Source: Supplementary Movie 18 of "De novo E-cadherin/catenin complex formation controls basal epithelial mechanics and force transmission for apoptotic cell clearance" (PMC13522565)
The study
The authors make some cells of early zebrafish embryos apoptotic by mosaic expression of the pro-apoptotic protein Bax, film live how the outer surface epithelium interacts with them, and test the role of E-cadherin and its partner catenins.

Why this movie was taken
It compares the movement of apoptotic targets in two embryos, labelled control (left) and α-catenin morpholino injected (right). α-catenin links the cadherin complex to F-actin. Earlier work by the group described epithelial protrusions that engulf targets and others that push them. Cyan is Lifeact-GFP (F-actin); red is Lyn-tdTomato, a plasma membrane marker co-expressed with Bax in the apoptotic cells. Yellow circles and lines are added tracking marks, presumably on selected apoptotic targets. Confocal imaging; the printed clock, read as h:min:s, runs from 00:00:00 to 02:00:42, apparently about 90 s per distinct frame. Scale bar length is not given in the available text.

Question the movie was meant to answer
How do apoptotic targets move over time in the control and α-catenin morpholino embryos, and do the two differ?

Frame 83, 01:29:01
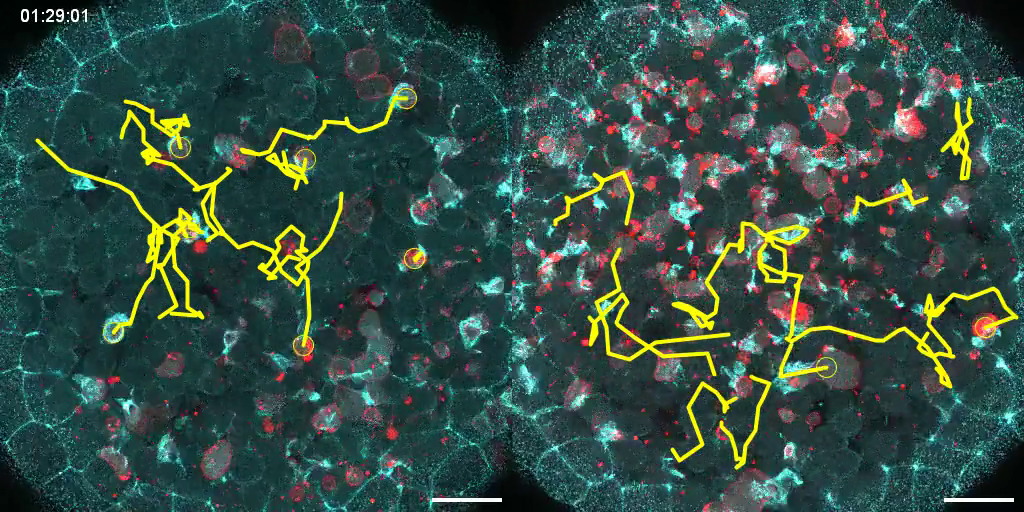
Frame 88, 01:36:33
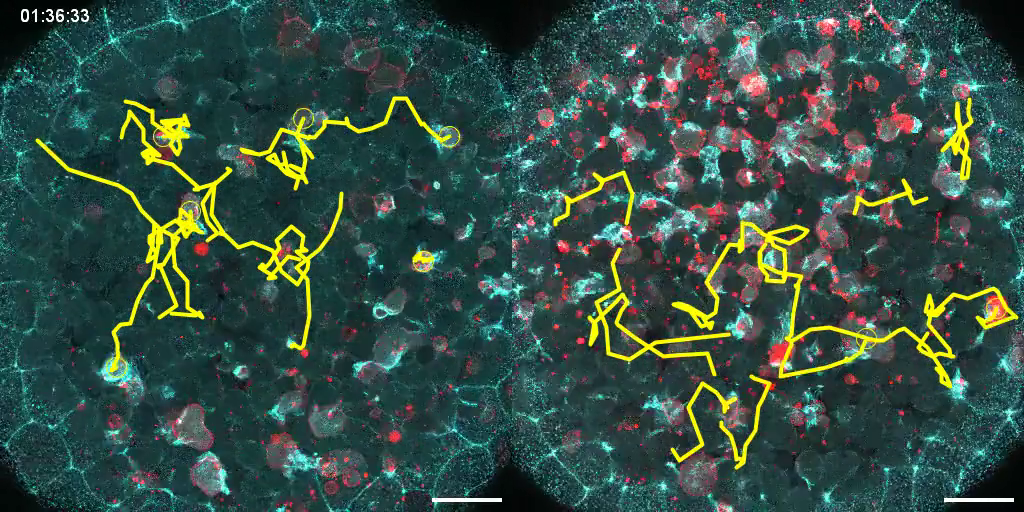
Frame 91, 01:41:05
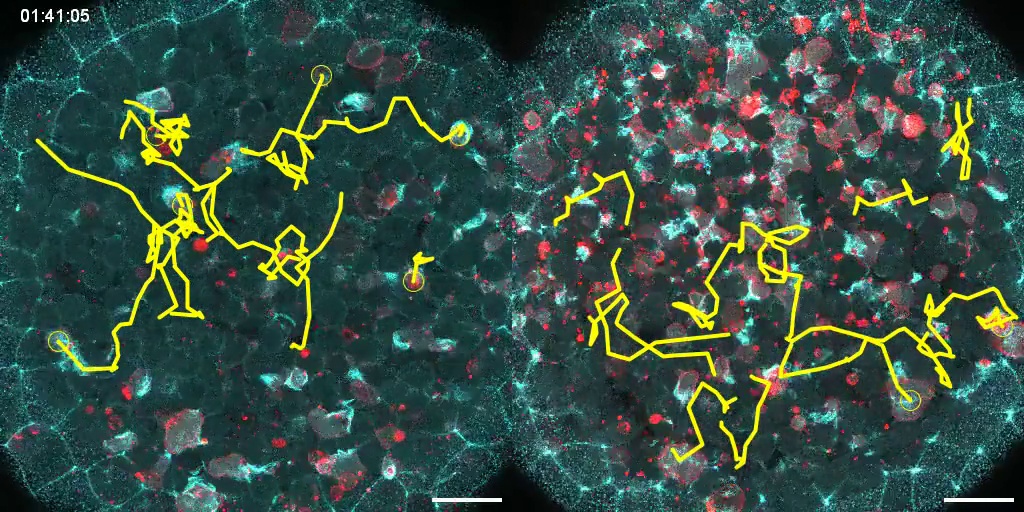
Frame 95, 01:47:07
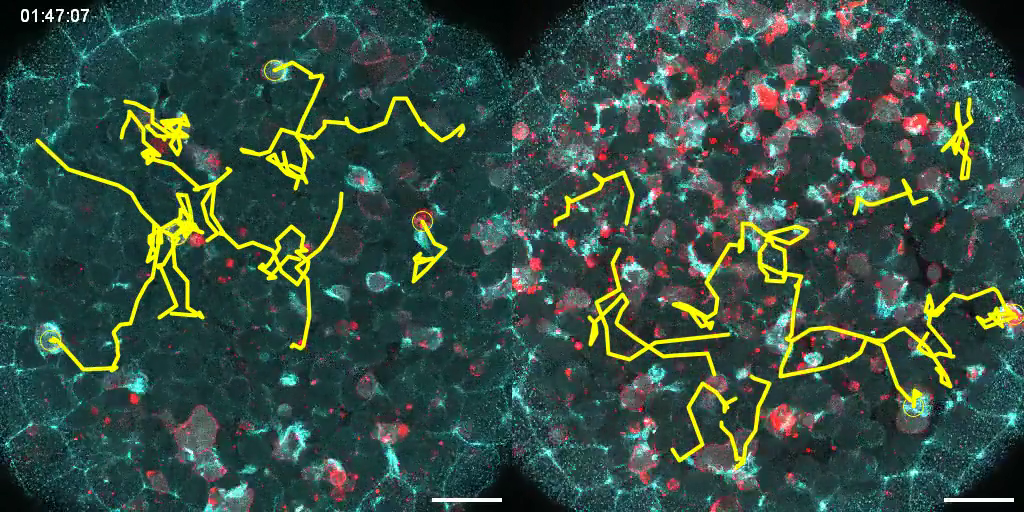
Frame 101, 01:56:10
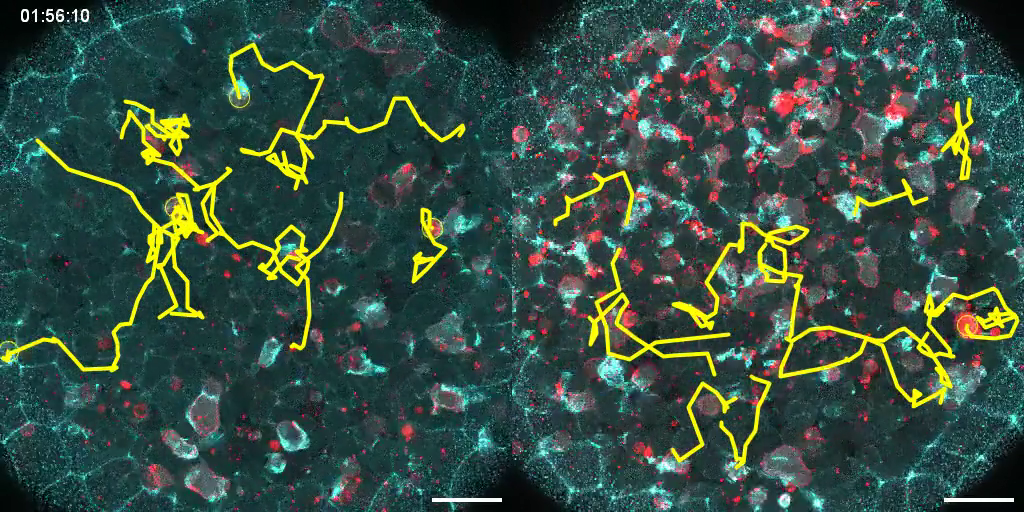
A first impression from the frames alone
Corpse repeatedly leaves a dense actin coat instead of being engulfed. Seen: actin brightens around a nearly stationary target, which then moves off with actin behind it. It stalls in actin again and leaves by a jump toward the margin. Inference: cups may fail, or cup and arm may be interchangeable states of one protrusion, with engulfment decided after full wrapping. Earlier work describes cups and arms as different protrusions.

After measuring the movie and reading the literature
Dying cell slips out of its actin coat
In one control zebrafish embryo, a dying cell that looks ringed by bright actin in a single optical plane is next seen about 20 micrometres away with an actin clump left behind, but this flat view cannot tell a push, a completed swallow or a failed swallow apart.

The decisive test, a z-stack with a phagosome marker, cannot be run on these files, and the claim that one corpse did this repeatedly came out weak. What remains is one track in one control embryo, with three coat-then-move episodes.

The surface epithelium of the early zebrafish embryo handles corpses with cups that swallow and arms that push. The first reader saw a corpse leave its actin coat and suggested that cups fail or turn into arms.

The images are real. The same embryo appears without marks in Movie 17. At frame 83 actin rings the corpse; by 85 it is a cap behind it. At 89-91 a dense coat stretches into a tail while the corpse moves 13 and then 21 um per frame. At 92-96 it sits nearly still in actin; at 97 a bright clump is left and a faint body lies 20 um away at the margin.

At 86-88, however, a second actin-rich corpse collides with the tracked one. Linking across 87-88 is somewhat cheaper if identities swap. My ring score also stays high when the picture shows a tail, so it cannot prove wrapping.

'Instead of being engulfed' is not shown either. In Movie 8, where only the epithelium carries the actin label, one target bulges from a barrel-shaped coat, the coat shrinks to a cap, and the target appears to stay inside one epithelial cell. I infer uptake; the authors mark many such control coats as successful cups in Suppl. Fig. 2G. So coat, displacement and clump can be what success looks like. The main-movie body also comes to rest at the margin and regains a rim. Its jump is about twice that in Movie 8, which counts against uptake.

For the first two episodes, pushing is the simplest account. The steps, up to 14 um/min, are typical of control maxima in Suppl. Fig. 5J, and one other target in the embryo alternates ring and cap. No other movie gave an event of failed engulfment (0 of 3).

The paper reports pushing, and stalled cups in morphants; in the parts read it does not describe control targets leaving coats. A referee asked whether arms explain all movement; the authors cite their 2021 work, which I could not read. Macrophages release targets after building actin, and zebrafish glia pass on corpses from cups. Cup-arm switching stays open at about 12%; mechanism is untested.

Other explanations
1. Episode 3 is a completed engulfment, about 0.25. For, n = 1: in Movie 8 frames 50-56 a ring becomes a barrel with the target bulging out, then a fading cap (bright actin pixels 1244 at 51 to 11 at 56), and the red target stays within the outline of one epithelial cell and is later ringed. The authors' Suppl. Fig. 2G marks many such control coats as successful cups. In the main movie the body rests at the margin, where surface cells cross the plane. Against: the 20 um jump exceeds the roughly 10 um shift in Movie 8; retention in Movie 8 was judged by eye and the tracker wandered at frames 60-63; no phagosome could be checked because the epithelium plane misses the margin.
2. True failed cup, including a cup turning into an arm, about 0.15. For: ring at 96, empty clump at 97, n = 1. Against: no z data or phagosome marker; 0 supporting events in other movies.
3. The corpse's own motility or cortex, about 0.1. For: ubiquitous Lifeact; a reviewer raised self-propulsion. Against: epithelium-only coats in Movie 8; the authors answer that earlier experiments excluded autonomous motility (those data not seen).
Separate flaw, compatible with all: identity swap at 86-88, about 0.5.

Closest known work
PMC8585483 (opened, passages) is nearest: macrophages build F-actin round soft particles, then squeeze futilely (about 14%) or 'pop' (about 24%; popping can end in release or uptake). Same: actin-rich attempt, then sudden displacement. Differs: IgG beads, macrophages, 3D. What would be new here is only an in vivo epithelial example, and that is not established.
PMC10820749 (opened, passages): zebrafish Muller glia form cups round dying cells, then often pass them to microglia or neighbours. Same: wrapping need not be terminal. Differs: retina, transfer between cells.
PMC13522565 (source, opened): same embryo; pushing, cups, stalled cups in morphants.
Hoijman et al. 2021 (the group's earlier work): not found in the two searches aimed at it, not read. It describes arms and may show this behaviour, so novelty is uncertain.
PMC7262594 (abstract only): Drosophila macrophages switch engulfment modes.

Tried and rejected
Automatic circle tracking failed; hand-read centres refined locally were used. The sector score was not specific for a ring. The epithelium plane of Movie 17 does not cover the margin. Duplicate frames and splices excluded. Overlay hiding the actin excluded with unmarked Movie 17. Movie 9 control too coarse. MOESM5, opened as a record of marked uptake, proved to show E-cadherin at cups, without actin: two targets with E-cadherin-rich edges stay in view for about 38 min, which does not test the actin question. Three literature searches on the behaviour and two for the group's earlier paper gave no titles or openings reporting cup-to-arm conversion.

